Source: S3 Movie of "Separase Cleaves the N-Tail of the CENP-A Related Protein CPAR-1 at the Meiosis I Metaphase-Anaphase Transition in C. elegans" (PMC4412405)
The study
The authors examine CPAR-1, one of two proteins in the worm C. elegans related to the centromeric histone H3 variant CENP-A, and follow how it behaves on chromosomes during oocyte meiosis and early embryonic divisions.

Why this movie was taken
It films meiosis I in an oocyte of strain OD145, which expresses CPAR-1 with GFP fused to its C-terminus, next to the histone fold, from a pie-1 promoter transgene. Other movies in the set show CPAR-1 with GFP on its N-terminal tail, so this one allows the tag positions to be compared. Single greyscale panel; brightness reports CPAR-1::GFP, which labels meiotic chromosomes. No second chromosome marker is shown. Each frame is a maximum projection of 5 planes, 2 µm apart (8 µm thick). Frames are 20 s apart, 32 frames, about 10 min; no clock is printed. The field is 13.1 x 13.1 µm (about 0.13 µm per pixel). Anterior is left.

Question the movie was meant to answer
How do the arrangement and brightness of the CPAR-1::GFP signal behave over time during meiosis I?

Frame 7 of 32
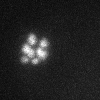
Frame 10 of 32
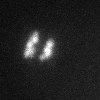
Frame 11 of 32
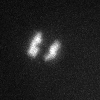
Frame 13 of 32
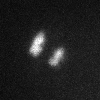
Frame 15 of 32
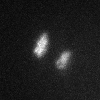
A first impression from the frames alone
Fold-side CPAR-1::GFP passes through anaphase onset with no step loss and stays on both homolog sets. Seen: as one cluster resolves into two rows and then two bars, both stay brightly labelled. My notes put total signal as roughly level through frame 9 and about half at the end, with no cytoplasmic rise. Established: separase acts at this moment to release homologs, and cleavage of the CPAR-1 N-terminal tail has been reported. Inference: the histone-fold part stays in chromatin while the tail may be removed, so anaphase chromatin could carry a truncated CENP-A relative. This movie cannot show what happens to the tail.

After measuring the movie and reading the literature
Core-tagged CPAR-1 stays on chromosomes as they part
In one filmed worm egg, a glow attached to the core end of the histone-like protein CPAR-1 stayed on both chromosome groups as they separated, whereas in a second egg a glow on the protein's tail vanished within about a minute, which is what the source paper already reports.

Two things are missing. No experiment in this paper carries tags on both ends of one CPAR-1 molecule, so tail loss from the protein filmed here is untested. And this movie is one oocyte, the only one available with this construct.

In worm oocytes, separase frees paired homologous chromosomes at anaphase I. GFP here sits beside the histone fold, so it reports the part of CPAR-1 built into chromatin. The first reader's observation holds in 1 of 1 oocyte. Chromatin signal stays between 0.95 and 1.07 of its start in frames 1-11, as the sets part, then drifts to 0.52 by frame 32. Both sets remain labelled and cytoplasmic background only declines. Artificial losses of 15% or more inserted at frame 8 stand out as the largest fall; a loss under 10% could be missed.

The contrast is sharp. With GFP on the tail (S2, 1 of 1), signal falls 63.6% in one frame, then to 0.08 by frame 9, while H2B stays near 0.94. The separase-site mutant (S4, 1 of 1) has no step. The paper gives 0.04 against 0.85 for these two, n = 12 and 10.

Some measurements are less tidy. In S2 the loss precedes wide separation by six frames, so the matching moment here is about frame 4, with only three frames of baseline. GFP::HCP-3 (S1), described as retained, gradually falls to 0.57 by parting. After frame 10 the main signal falls 48% while background falls 23%, so background bleaching alone does not explain the fade. H2B reaches 0.72 at 3.5 µm separation, against 0.71 for CPAR-1::GFP, and the right-hand set dims and then recovers, which favours depth and projection effects. Slow real loss is not excluded.

The reading that the fold stays while separase removes the tail is the best account, about 85% likely, resting on the paper's tag-position, sep-1(RNAi) and site-mutant data. The retention is seen; the cut in these molecules and its direct cause are inferred. The main rival is that the C-terminal fusion is itself uncut. The authors note that biochemical proof is lacking.

None of this is new. The abstract, a Results heading, Fig 3A (n = 12) and the S3 legend state it, and the proposed site mutant and H2B reference are already there. Later work accepts the result. All five figures were opened. The finding is sound but is the paper's own headline, so interest is low.

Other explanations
1. The C-terminal fusion is not itself cut, so whole CPAR-1 stays. For: no tail reporter; different transgene. Against: pie-1-driven N-terminal GFP::CPAR-1 is still lost, so expression level is not the reason. About 12%; not excluded.
2. Whole CPAR-1 leaves chromatin at onset. Against: signal level through frames 1-10 (1 of 1 oocyte) and n = 12 in the paper. Under 2%.
3. A large step hidden by saturation, scaling or projection. Against: injected losses of 15% or more are found in this movie, and the real step in S2 is found. About 2%. A step under 10% remains possible.
4. Real slow loss of the histone fold after onset. For: signal falls 48% after frame 10 against 23% for background and 23% for S4 after its onset; CPAR-1::GFP is very weak in embryos. Against: H2B falls alike at matched separation, and the right set recovers. About 15%; needs z-stack sums with H2B in the same oocyte.

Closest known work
Nearest: PMC4412405, the source (opened): same strain, same movie, same conclusion. Left as new: nothing of substance, only a per-frame curve and a 15% detection limit from one oocyte.
PMC9577544 (opened at keyword passages): accepts that CPAR-1, not HCP-3, is cleaved; sequence evolution, no imaging of the event.
PMC10760073 (opened at keyword passages): cites Monen 2015 among separase biosensors; follows separase and securin instead.
PMC8259991 (opened at keyword passages): CENP-A tail in germline inheritance; the returned passages do not treat CPAR-1.
PMC4171520, PMC3722485 (listing only): separase function in worm embryos.

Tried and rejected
Hidden step at cleft opening: none of 15% or more (injection test); smaller not testable. Released GFP cloud: none seen; the ring measure is dominated by chromatin glare, so it is a weak test. Unequal retention between sets: rejected, because the brightness order reverses by frame 26. Background bleaching as the whole cause of the late fade: I leaned on this before, and it fails (23% vs 48%). GFP::HCP-3 as a flat retention control: fails, as it drops to 0.57 before or at parting, gradual rather than a step.

